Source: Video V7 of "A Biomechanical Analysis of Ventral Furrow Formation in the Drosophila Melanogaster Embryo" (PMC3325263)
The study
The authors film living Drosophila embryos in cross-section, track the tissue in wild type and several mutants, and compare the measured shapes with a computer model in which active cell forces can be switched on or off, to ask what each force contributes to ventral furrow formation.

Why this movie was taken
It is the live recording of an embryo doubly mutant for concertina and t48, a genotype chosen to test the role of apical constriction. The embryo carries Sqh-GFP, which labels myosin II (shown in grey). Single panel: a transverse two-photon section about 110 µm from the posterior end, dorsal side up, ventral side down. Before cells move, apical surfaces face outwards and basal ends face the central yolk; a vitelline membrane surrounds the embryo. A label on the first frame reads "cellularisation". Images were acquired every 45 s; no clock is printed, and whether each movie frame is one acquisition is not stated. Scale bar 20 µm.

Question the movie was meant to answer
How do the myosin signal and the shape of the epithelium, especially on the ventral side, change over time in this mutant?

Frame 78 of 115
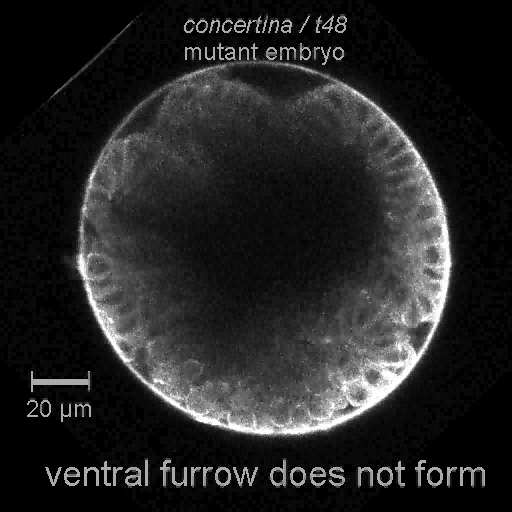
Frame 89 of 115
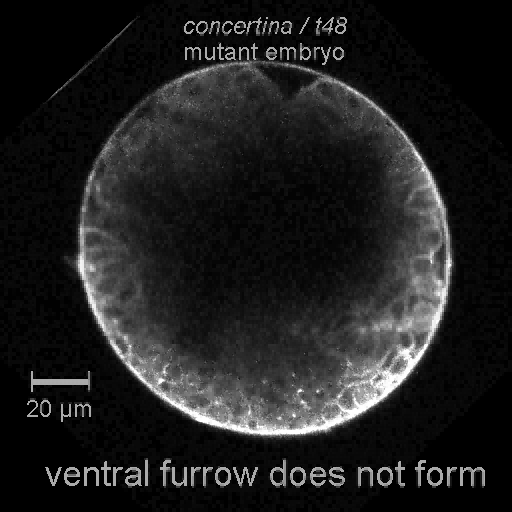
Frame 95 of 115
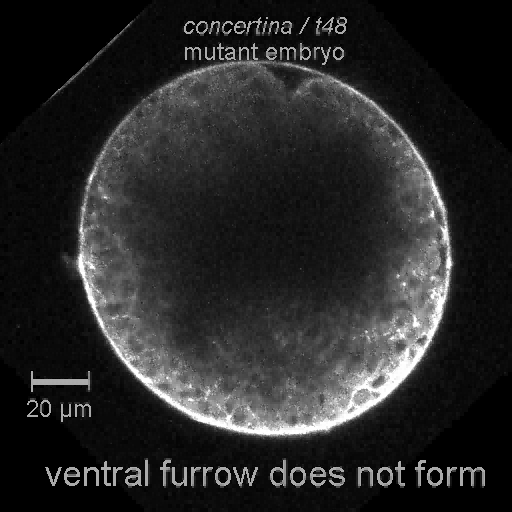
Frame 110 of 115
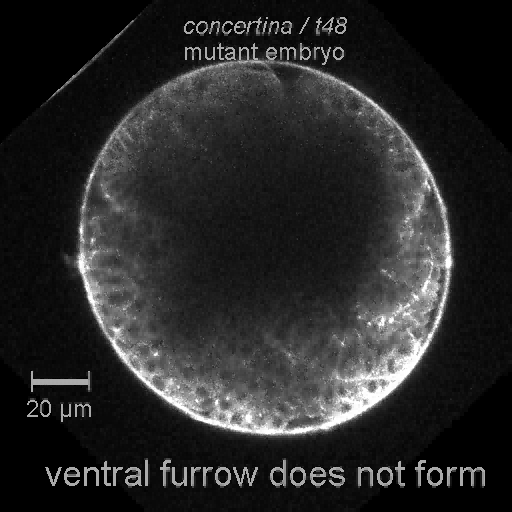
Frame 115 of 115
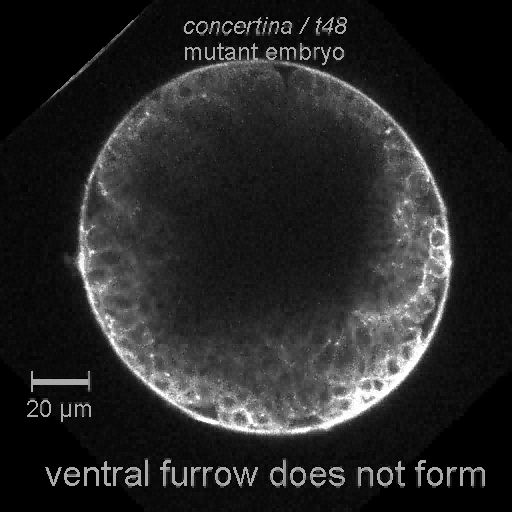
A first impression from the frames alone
Uninternalised cells may lie over the apical face of the ectoderm, giving an inverted germ-layer order. A curved Sqh-GFP line persists and smooths between frames 108 and 115. Round, loosely packed cells lie between it and the vitelline membrane. Inside it, fainter elongated profiles are arranged more like an epithelium. In wild type, mesoderm spreads along the basal face of the ectoderm after internalisation. Here the loose cells would be on the outer face, with the line marking the ectoderm's apical surface. That would mean mesoderm can lose epithelial order and spread without invaginating, or that germ-band movement slides ectoderm beneath it. Cell identities are inferred; a fold cut obliquely is the main alternative.

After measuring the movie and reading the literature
Mutant flank line probably grows from older fold
In the one fly embryo filmed that cannot form its ventral furrow, a late curved myosin line under rounded surface cells is real, and its deep part follows a crease seen much earlier on the same flank, but which tissue lies on which side was not tested.

This report rests on one fold on one of two flanks of one embryo. The tests that would settle layer order, namely a mesoderm marker, a polarity marker and neighbouring planes, cannot be run on this movie.

The curved myosin line is real. It runs from just beneath the surface near the right equator to about 26 um deep ventrally, and its shallow part exceeds every displaced copy of the path in 9 of 9 frames from 107 to 115. The mirrored flank shows nothing comparable. Rounded cells with bright rims lie outside it.

Its history changes what it may mean. The basal-myosin-poor arc, which in wild type marks the future mesoderm, ends at about 54-65 degrees on this side. A crease starts beside that edge, at 45-55 degrees, in frames 62-66, and by 72 is an open notch with an oblique line below. The deep line exceeds all null placements in 33 of 33 frames from 83 to 115. The link back to the first crease is weaker: frames 75-77 and 82 are not above the null maximum and the best-fit angle wanders. A deeper test path also fell to null level at frames 96 and 100. In frames 72-85 surface tissue at the equator moved ventrally in 13 of 13 steps, about 21 um in all, while tissue beyond the notch hardly moved. It may have entered the fold or left the plane.

The shallow part is younger: it passes the null in only 4 of 47 frames before 107, and appears as cells round up in the lobe dorsal to the notch. A composite line is therefore likeliest: an old fold wall joined to a newer boundary.

Inverted germ-layer order is not excluded, since a fold could carry mesoderm on its outer wall. Its specific support is weak. From 107 to 115 superficial tissue over the line moved ventrally in 8 of 8 steps at 0 degrees, not dorsally; a small dorsal drift at 30-60 degrees in 100-107, at most about 2 degrees, is the exception. Tissue inside the line is no better ordered than tissue outside. Other movies show no such line, but end too early or are a different mutant.

The paper reports only the missing furrow, and Figure 6 stops before these events. Disorganised ventral cells after failed invagination are known in twist mutants, which cta/T48 embryos are said to resemble. What remains is a descriptive case of late abnormal folding; its cause is untested.

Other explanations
(A) Inverted order, uninternalised mesoderm lying on the apical face of the ectoderm: about 15%. For: the crease starts beside the likely mesoderm edge, ectoderm moves towards it, and round cells lie outside the line. In 100-107 outer tissue at 30-60 deg drifted slightly dorsally, in 4-6 of 7 steps, total only -1.2 to -2.2 deg. Against: in 107-115 superficial tissue at 0 deg moved ventrally in 8 of 8 steps (+5 deg), and at 10 deg ventrally in 5 and dorsally in 0 of 8, so cells were not spreading dorsally over the line then; the clearest round cells lie well outside the original ventral arc and appear in an existing lobe. No marker test is possible. (B) The shallow segment is basal or lateral cortex of dividing or stratifying ectoderm: about 15% as a separate explanation. For: it appears with bright round cells at 104-107 and is rarely above null before. Against: it joins the older line smoothly by 110-113. (C) Out-of-plane tissue carried through the fixed section: about 8% as the whole explanation, probably contributing; the jump at 101-102 just precedes the shallow part. Not testable in one plane. (D) Imaging artefact: under 2%.

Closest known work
Nearest opened: PMC4051702 (passages): transverse sections of twist alleles; null embryos lose a minor furrow and ventral cells become disorganised by early stage 9. Same: disorganised uninternalised ventral cells. Differs: different genotype, and no flank fold or inverted layering in the passages read. PMC7054018 (opened, passages) states that cta plus T48 loss resembles twist mutants. What is left as new is only a description: a one-sided flank crease in one cta/t48 embryo, later joined by a shallow line under round cells. Others: PMC5693868 (opened, passages): furrow unfolding in Brd mutants, cells appearing pulled out before mitosis; differs, secondary unfolding. PMC5042651 (opened, passages): Chironomus mesoderm ingresses without early fog/t48; differs, inward ingression. PMC6794076 (opened, passages): cites Kolsch 2007 that loss of fog and T48 prevents internalisation. PMC9081377, PMC11081494 and PMC2758545 (opened, passages): nothing on this late structure, though PMC2758545 mentions twisted germ bands in weak stocks. Not opened: PMC12527948 (abstract), compression from mitotic domains plus germ band extension, at the head-trunk boundary; PMC6609679 (abstract), ectopic EMT induces ectopic folding. Kolsch 2007 was searched for and not found.

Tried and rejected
Active dorsal spreading of superficial cells: not supported in 107-115 (0 dorsal of 8 steps at 0 and 10 deg); a slight dorsal drift at 30-60 deg in 100-107 is reported as the exception. The estimator recovered an imposed 2-degree shift. Mirror structure on left flank: absent. Structure-tensor test that tissue inside the line is more epithelial: not supported. Deep-path continuity: first path failed at 96-100; a shallower path passed 33 of 33 frames 83-115 but failed at 75-77 and 82. Equivalent in wild type, bnt, arm: none seen, stages do not match. A check returned no output and a check was an empty script; the last motion lines of a check were cut off and are not used.

